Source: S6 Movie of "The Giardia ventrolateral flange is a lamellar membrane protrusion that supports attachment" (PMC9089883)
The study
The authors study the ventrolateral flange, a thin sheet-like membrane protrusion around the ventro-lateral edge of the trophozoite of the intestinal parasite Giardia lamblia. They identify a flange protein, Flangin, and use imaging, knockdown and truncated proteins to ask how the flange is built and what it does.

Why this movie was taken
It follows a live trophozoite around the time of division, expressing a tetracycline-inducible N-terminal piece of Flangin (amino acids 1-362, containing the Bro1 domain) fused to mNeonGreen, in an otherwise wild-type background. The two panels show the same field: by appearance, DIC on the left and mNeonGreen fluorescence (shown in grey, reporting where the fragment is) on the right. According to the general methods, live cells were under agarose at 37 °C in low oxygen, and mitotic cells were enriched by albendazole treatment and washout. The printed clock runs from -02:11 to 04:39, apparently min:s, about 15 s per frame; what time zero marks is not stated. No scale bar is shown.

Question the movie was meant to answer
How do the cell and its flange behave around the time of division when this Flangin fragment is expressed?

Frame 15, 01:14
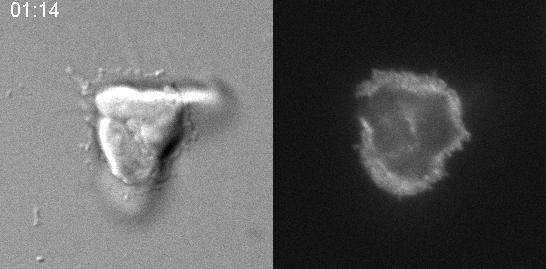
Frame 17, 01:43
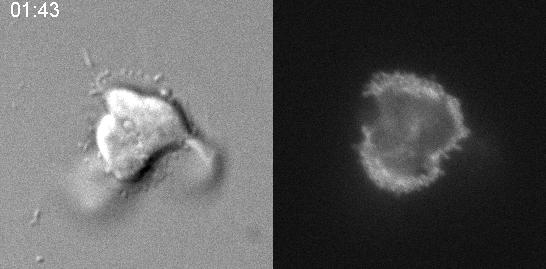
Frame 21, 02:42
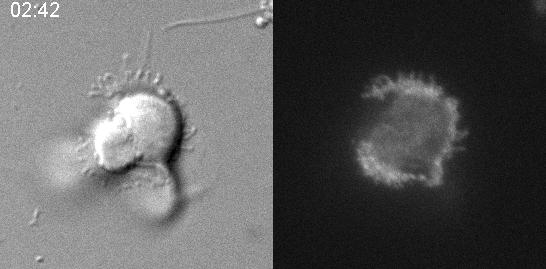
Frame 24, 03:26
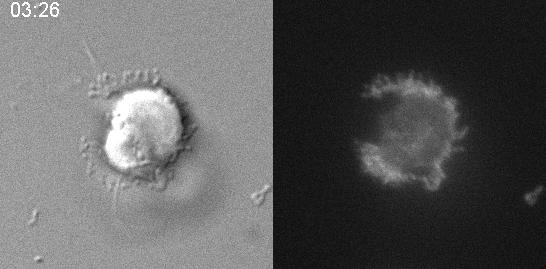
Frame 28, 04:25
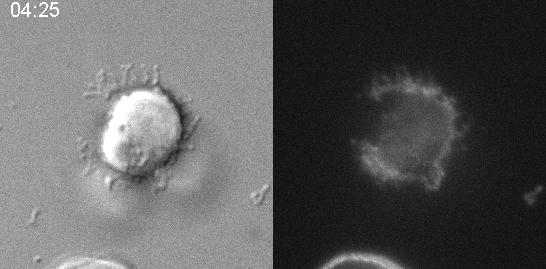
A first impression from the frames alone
The flange seems to come apart along its existing notches, as if built of three segments. Before zero, two notches divide the labelled rim into a front segment and two lateral arms, with edges that look stepped rather than continuous. Later, on the bulge side, the rim thins to a thread between a dense lateral arm and the drawn-out front corner, close to where the notch had been, and on the shoulder side a step persists between arm and front segment. The segments also behave differently: the front deforms into corners and loops, one arm frays, the other stays dense. This suggests structural units with weak joints at the flagellar exits. The link between late thinning and the old notch is inferred from position, because the notches become hard to follow after about 00:59.

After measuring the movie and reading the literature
Parasite's skirt thins beside an old notch
In one Giardia cell that tries and fails to divide, the glass-hugging membrane skirt thins to a thread beside one of its two old notches and then back into the neighbouring stretch, while the other notch stays a narrow step, so it is not shown that the skirt is built of separate pieces.

First, the limits: this is one cell, and only one of its two notches behaves as proposed. No flagellar or membrane marker, second focal plane or second labelled failing cell was available, so cause is untested.

The ventrolateral flange is the thin sheet Giardia lays on the surface it grips. Here a Flangin fragment reported to block flange disassembly is expressed, and a cell tries to divide and fails. The first reader proposed that the flange comes apart at two existing notches, as though made of three segments.

The notches are real. Before time zero the rim narrows from 15-19 px in the lateral arms to a few pixels at two shoulder positions, with a narrower front between. By eye the upper one survives as a step to the last frame, and the lower is visible near x=430, y=180 through frames 14-16.

The thread is real too, but fits only partly. It begins at frame 17 at x=415-425, beside the lower notch on its arm side, then grows away from it: rim width at x=405 falls from 21 px in frame 14 to 8 in frame 21 and 3 in frame 29. The arm is being lost from its tip backwards. The trend is not perfectly smooth at x=425, and the arm core at x=395 also narrows from 25 to 14 px. The upper notch makes no thread; there the arm and front thin together. Fading alone cannot make a local thread, but local lifting out of focus can.

DIC offers a simpler cause. The furrow indents the middle of the front segment, a bulge pulls out at lower right, and the body rounds up over a stuck flange, leaving beads and spikes all round. Uneven retraction suffices; the notch may have set the starting point. Both are inference, and the authors call the spikes newly formed projections.

A three-part flange is not supported. Shoulder steps appear by eye in Fig 1B (right) and Fig 5B, but S3 is continuous around both shoulders, S8 has one gap in a different place, and Fig 1B (left) is called completely encircling. Flagella cross the rim at changing places. The proposed bleaching test would not decide, because Flangin hardly exchanges even inside an unbroken flange.

The paper prints this cell in Fig 4C and reports the unretracted flange and failed division; I found no mention of notches or segments in the text read. Observation partly right, segment model undecided and unlikely, interest modest.

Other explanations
1) Weak joint: the lower notch concentrates strain and starts the tear, without separate modules (about 20%, compatible with the best). FOR: start within 5-15 px. AGAINST: 1 of 2 notches, 1 cell, growth away from it.
2) Three-part flange with joints at flagellar exits (about 7%). FOR: two sharp steps; shoulder steps or breaks by eye in Fig 1B right and Fig 5B Halo-Rac. AGAINST: S3's flange is continuous round both shoulders before bleaching (rim maximum 147-217; the same kind of measure finds S8's gap at 0.00-0.02 of the median in 7 of 7 frames sampled); S8's gap is about 25 deg from the front, not the 55-65 deg here, and single; Fig 1B left encircles the cell; S4 Fig mitotic rims show no such pair. DIC flagella cross the rim at changing places (f11 mid-front, f12 near the lower notch).
3) Fold or overlap of one sheet (explains the NOTCHES; not exclusive). FOR: oblique overlapping edges; Fig 1B 'thin and flexible'; in S3 a posterolateral gap closes on one side and opens on the other (visual only; my numerical test failed). Needs a membrane channel; none exists.
4) Focus, bleaching or phototoxicity (about 13%, thread mainly focus or bleaching, or cell dying from light). Label fades (98th percentile 200 to 106). Uniform bleaching alone cannot make a local thread beside a bright arm; local lifting out of focus is not excluded. The authors note oxidative stress in fluorescence filming, but also 32% failure in DIC only.

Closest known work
PMC9089883 (opened; nearest): same cell, stabilised regions of flange, partial disassembly; gapped flanges after GlRac knockdown. Left as new: only that in this 1 cell a thread starts beside 1 of 2 notches and extends into the arm. PMC3150270 (opened by keyword): TIRF shows the flange flat on glass; no segments or notches in returned passages. PMC10165398 (abstract opening only, not opened): animal cells rounding on partial loss of adhesion form retraction fibres; similar shape change, but actomyosin dependent, whereas Giardia lacks myosin. Searches at checks found no segmented-flange paper; titles and abstracts only, older EM papers out of reach.

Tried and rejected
Angular minimum as automatic notch tracker: jumps to the furrow dip in f12-13 and loses the upper notch in f15-16, so positions were also read in fixed image coordinates. Flagella as the cause: no stable flagellum at either notch in DIC. Numerical test of the S3 posterolateral gap failed because the window took in background; not used. S8 as a matching shoulder notch: withdrawn, because its gap sits nearer the front. S4 and S7: DIC only, label segments not testable. S1: flange label goes cytoplasmic within about 25-50 s without visible notch-wise break-up, but few time points.

